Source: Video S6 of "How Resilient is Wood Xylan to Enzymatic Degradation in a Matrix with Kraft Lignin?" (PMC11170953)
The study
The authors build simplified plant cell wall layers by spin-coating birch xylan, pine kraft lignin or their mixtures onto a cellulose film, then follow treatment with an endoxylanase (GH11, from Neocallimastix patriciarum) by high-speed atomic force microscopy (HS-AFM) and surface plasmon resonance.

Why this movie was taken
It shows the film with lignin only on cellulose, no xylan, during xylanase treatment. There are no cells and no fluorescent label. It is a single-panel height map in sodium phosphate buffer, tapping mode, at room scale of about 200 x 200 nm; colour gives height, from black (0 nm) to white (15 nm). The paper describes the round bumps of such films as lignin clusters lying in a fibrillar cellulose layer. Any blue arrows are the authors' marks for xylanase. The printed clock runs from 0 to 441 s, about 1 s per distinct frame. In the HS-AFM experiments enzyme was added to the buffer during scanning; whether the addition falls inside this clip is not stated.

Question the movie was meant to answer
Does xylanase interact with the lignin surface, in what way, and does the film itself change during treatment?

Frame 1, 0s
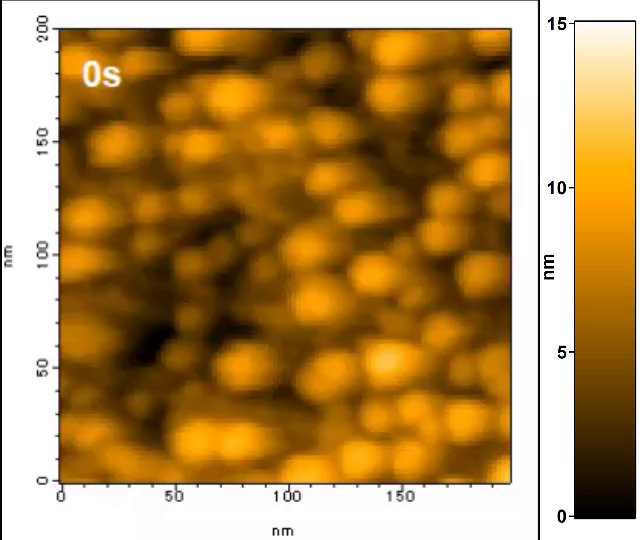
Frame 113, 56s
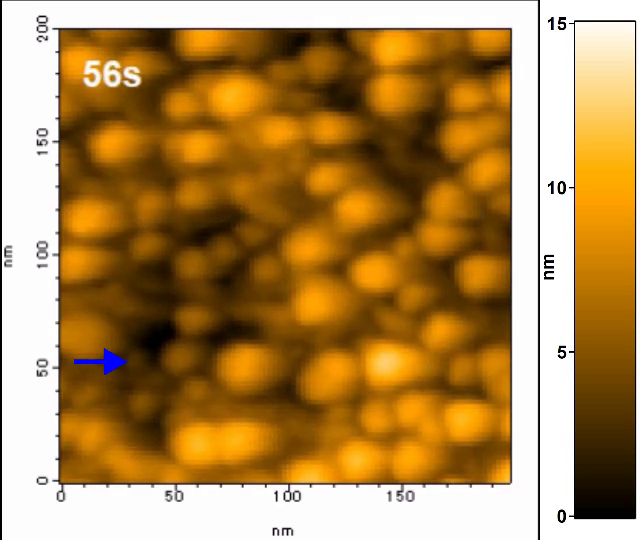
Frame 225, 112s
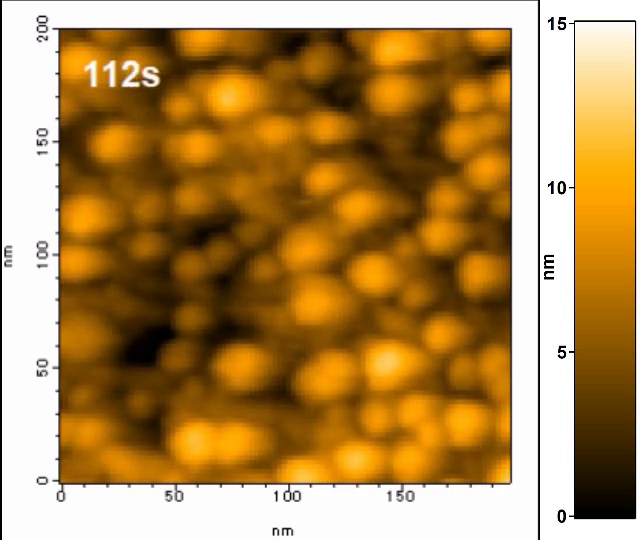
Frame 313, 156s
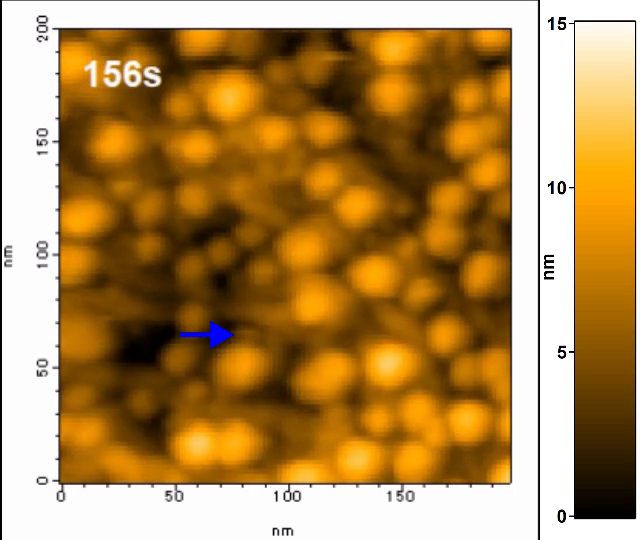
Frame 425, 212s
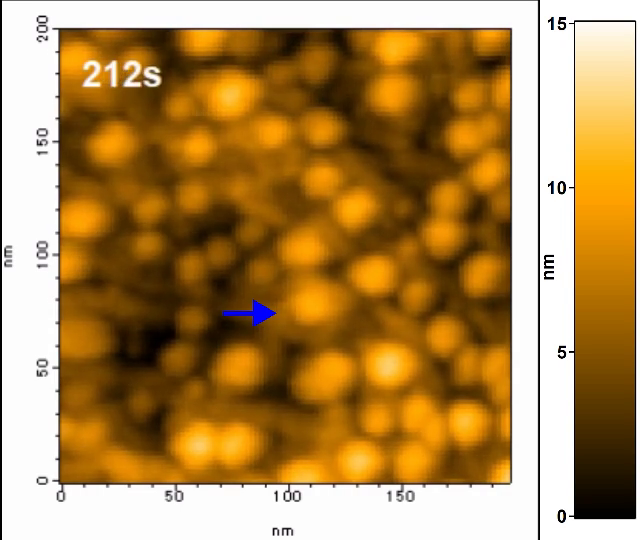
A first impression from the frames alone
One nanoscale site captures visitors five times. Seen: marked bumps of about 2 to 3 nm occupy the same place at 19, 76, 113 to 115, 144 to 161 and 182 to 189 s, and leave it empty in between. Most other marked sites are used once. Inference: binding is not uniform over the lignin film. The site may let a small protein touch lignin and cellulose together, or may hold residual carbohydrate, which would be a specific ligand for a xylanase. A tethered lignin flap that rises and falls would give the same record.

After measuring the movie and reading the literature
One nanoscale pocket on lignin fills five times
In one movie of a lignin film treated with the enzyme xylanase, a bump about as tall as one enzyme molecule came and went five times in the same 10-nanometre pocket within about three minutes and then never returned, but with no enzyme-free movie nothing proves that the bump is the enzyme.

First, what cannot be said: there is no enzyme-free movie of this lignin film at this speed, no inactive-protein control and no change of tip force. The identity of the bump and the cause of its return are therefore inferred.

What is seen is firm. After conversion to height and registration, one pocket beside a large lignin cluster sits at about 2 nm with a scatter of about 0.1 nm and jumps to 3.2-5.1 nm at 19, 76, 113-115, 144-161 and 182-189 s: 5 of 5 claimed visits, at positions within 1-3 nm, empty between. The drawn arrow is not the cause: it stays from 162 to 181 s while the pocket is empty.

The first reader's account needs limits. Only two of five visits reach 3.1-3.2 nm. The first two last one frame and are clipped by the mask or smeared. The fifth, and the end of the fourth, are about 1.7 nm. After 190 s nothing returns. Nor is reuse confined to this pocket: an arrow-blind search of a clean interior, 0-301 s, finds 35 upward and 2 downward events at 1.3 nm, at 25 places, 3 of them used three times or more. This exceeds nulls matched for height, flicker and slope (p <= 0.0005). But at a stricter 1.6 nm this pocket is the only reused place, and without it no clustering remains. The strong claim is thus one pocket; 'a few pockets' is tentative.

What visits? The full height equals the 3.2 +/- 0.3 nm later measured for this xylanase on mica, and plasmon resonance shows enzyme gathering on lignin. I give about 60% to single enzymes lodging in a sheltered pocket. A film flap or loose fragment keeps about 25%: half-height states and later silence suit it, although no matching loss of volume appears nearby. One returning molecule and several visitors are not distinguished. Nor is strong binding separated from shelter: HS-AFM tips remove even streptavidin from biotin. Residual carbohydrate is untested.

The paper states that xylanase adsorbs and desorbs here and marks it with arrows. Its text, Figures 1-4 and the supplement pages viewed do not analyse reuse. Figure 4 draws enzymes spread over lignin. The five other movies cannot test it. My search was limited and found no print report for lignin, though reoccupied single sites are familiar in HS-AFM. The deciding test is the same arrow-blind map with and without enzyme.

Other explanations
1. Film flap or loose lignin/cellulose fragment that rises and falls, about 25%. For: same place each time; a half-height state; slightly raised baseline afterwards; silence after 190 s; no enzyme-free control. Against: no matching loss nearby. Gain within 8 nm is 188, 176 and 61 nm3 for visits 3, 4 and 5; the 8-14 nm ring changes by +3, -10 and +2, and the 14-26 nm rings together by -55, -29 and +5 nm3. The first two outer losses are spread thinly, less than 0.05 nm on average, but are not zero, and the arrow mask hides part of the left side; a flap rising without lateral loss (a hollow lift) would also pass.
2. One particle hopping in and out rather than five visitors: not separable from the best explanation. A second flickering site about 20 nm away becomes active at 165 s as this one empties; both are occupied at 182-189 s, so at least two particles are present then.
3. Detection bias, the tip removing all but sheltered molecules: likely contributes. Events lie low (68% below median height), and HS-AFM tips disrupt even streptavidin-biotin.
4. Scan, compression or arrow artefact, under 3% for the 113, 144 and 182 s visits: arrow present while the site is empty; compact bumps over several frames.
5. Residual carbohydrate as specific ligand: under 10%, untested; the film was made without xylan.

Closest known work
Nearest: PMC11170953 (source, opened): same movie, adsorption and desorption stated. Left as new: the measured five-fold reuse of one pocket, its later silence, and the arrow-blind count of reused places.
PMC11898079 (opened, passages; same group 2025): same GH11 xylanase by HS-AFM, 3.2 +/- 0.3 nm high, weakly held and mobile on mica, brief dimers; no lignin, no reused site in the passages read.
PMC7496922 (opened, passages): HS-AFM occupancy traces of streptavidin leaving and rebinding single defined sites, with tip-caused loss; the same kind of record on engineered sites.
PMC10799419 (searched passages and title only): single-molecule Cel7A on lignified cellulose; other enzyme and resolution.
PMC4324961 (searched passages only): HS-AFM of cytochrome c adsorption and desorption; no reused site found there.
PMC3577619, PMC9107766 (abstract openings only): bulk effects of lignin on GH11 xylanases.

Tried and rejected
Arrow or compression artefact: rejected, the arrow persists while the site is empty. Drift and margin distortion: real at the margins and after 303 s, so clustering was limited to 0-301 s and then to a stricter interior. Uniqueness of the site: rejected at 1.0 and 1.3 nm; at 1.6 nm it is the only reused site. Clustering explained by height, flicker or slope: rejected for the whole set, and at 1.3 nm also without this site; weak without this site and the pit (p 0.01-0.02), absent at 1.6 nm. Lateral donor for the bump: not found. The second arrow site (165-295 s) flickers with gaps. A lasting rise of about 2.7 nm of the bright cluster between 315 and 330 s was not pursued. First registration attempt failed on a software argument. Repeat in other movies: not possible.

